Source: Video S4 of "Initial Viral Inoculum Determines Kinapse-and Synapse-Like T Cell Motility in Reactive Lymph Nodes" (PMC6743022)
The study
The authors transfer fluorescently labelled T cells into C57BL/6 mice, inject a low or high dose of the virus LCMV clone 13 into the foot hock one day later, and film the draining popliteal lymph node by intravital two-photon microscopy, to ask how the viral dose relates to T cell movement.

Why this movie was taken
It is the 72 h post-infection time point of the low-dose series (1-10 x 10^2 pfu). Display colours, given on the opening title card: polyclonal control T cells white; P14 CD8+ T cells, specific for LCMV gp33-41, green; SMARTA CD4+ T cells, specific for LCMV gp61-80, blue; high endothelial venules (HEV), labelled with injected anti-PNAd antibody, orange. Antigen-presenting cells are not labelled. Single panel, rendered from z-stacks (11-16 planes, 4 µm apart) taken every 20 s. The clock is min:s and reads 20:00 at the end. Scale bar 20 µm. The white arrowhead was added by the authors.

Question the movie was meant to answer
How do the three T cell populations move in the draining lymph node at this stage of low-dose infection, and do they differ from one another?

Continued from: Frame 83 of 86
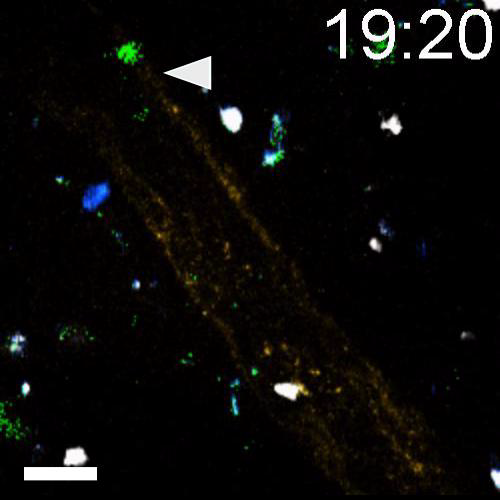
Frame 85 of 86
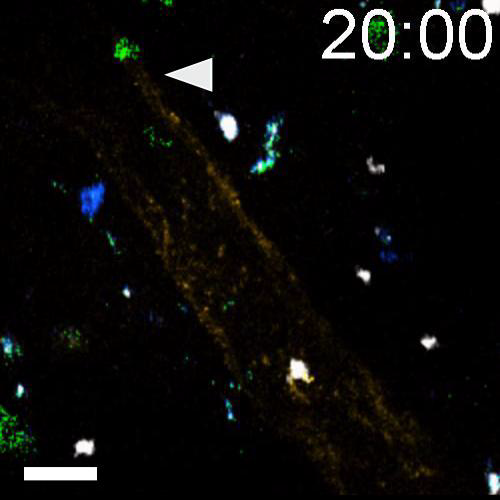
The node ends the recording still permissive to crawling, with antigen-specific cells on both sides of the moving–pausing divide. Three controls outside the venule cover about 9–12 µm in 40 s, one starting slowly and then accelerating. Another overlapping the vessel rounds up and moves about 6 µm. Fixed structures shift only 2–3 µm. The dim SMARTA cell that had been crawling turns and travels some 10 µm more, ending beside a small mixed-label cluster; its faintness makes the track uncertain.

The left SMARTA cell changes from oval to irregular without moving beyond drift. The arrowed P14 cell shifts about 1 µm and ends only about 7 µm from where it began 20 min earlier, the longest hold of any clear T cell here and consistent with the authors' synapse-like label. A faint P14 signal over the venule is too intermittent to track.

At this stage of low-dose infection, I see no population-wide arrest. Local antigen contact may hold a few cells, but so few tracks cannot rule out modest speed differences.

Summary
A lymph node lets naive T cells arrive through high endothelial venules and crawl in search of antigen; recognition slows or stops them until they disengage. At 72 h after low-dose infection, this node remained permissive. Controls covered 16–20 µm in the first minute, one about 40 µm in 3 min from 09:40, and one about 34 µm between 16:40 and 19:20. Antigen-specific cells also travelled: a P14 cell crawled about 35 µm between 09:40 and 13:20, then about 29 µm by 16:40. One SMARTA cell covered roughly 25 µm in the minute from 03:40, and another about 35 µm between 17:00 and 19:20.

Against this background one P14 cell held its place. The arrowed cell, beside the venule wall, stayed within about 7 µm of its average position for all 20 min, averaging near 2 µm/min while it kept changing shape. Its upper neighbour sat at the edge of the field and another P14 cell passed along the wall between about 07:40 and 09:40, so other P14 cells came and went around it. The left SMARTA cell was slow but not fixed: it shuttled over some 24 µm along the opposite wall.

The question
The movie answers partly. All three populations crawl in a stop-and-go manner, and none shows group-wide arrest, so most tracked specific cells are not stably held by antigen at this stage. Frames 28–35 and 54–63 show fast controls; frames 54–75 show P14 travel at nearly 10 µm/min; frames 36–39 and 76–83 show SMARTA travel at control-like speed. Controls pause too, one for about 5 min early on. The clearest difference is one P14 cell that never leaves, which the authors call synapse-like.

The white cell that stays equally still is a poor control. Its edges carry several labels, unlike moving controls, and the authors call similar nonmotile white cells in their other movies probable autofluorescent macrophages. I cannot say whether average speeds differ: specific cells are few, many tracks are lost in depth, and antigen-presenting cells are unlabelled. Comparing doses or stages requires measured tracks from the other movies.

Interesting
1. One P14 cell stays while others pass. It remodels constantly, and crept 7–9 µm around 04:00 and again after 13:20, so this looks more like a loose, mobile contact than a fixed one. Poor traction is possible, and in other work recently activated CD4+ T cells are slow for reasons of their own (PMC4459086), which could apply to the left SMARTA cell. Confidence in the hold is high, in its cause low. Labelled dendritic cells, a calcium reporter and MHC blockade would separate these.

2. Two P14 cells, about 4 min apart, approached the marked wall past the same stationary mixed-label cell and then slid over it, crossing some 20 µm apart. They may have followed the same stromal strand. Confidence is low with two cells; labelled reticular fibres and more tracks would test it.

3. A control may have left the venule. It shifted across the wall around 04:00, lingered outside, detached by 07:00 and moved into tissue by about 08:00. Elsewhere, T cells cross the endothelium in about 1.5 min and then spend many minutes in a channel outside it before entering the tissue (PMC9715433), which fits this pause. Confidence is low to moderate, because passing above or below looks similar. A lumen dye, a label for the perivascular sheath and finer z-steps would show the route.

4. A motile P14 cell was about 11 by 14 µm, against 6–8 µm for the arrowed one. It could be an activated blast moving after priming. Confidence is low to moderate for its size, because its speckled outline may be broadened by depth, and low for its state. Volume measurements with Nur77 and cell-cycle reporters, plus dye dilution, would test this.

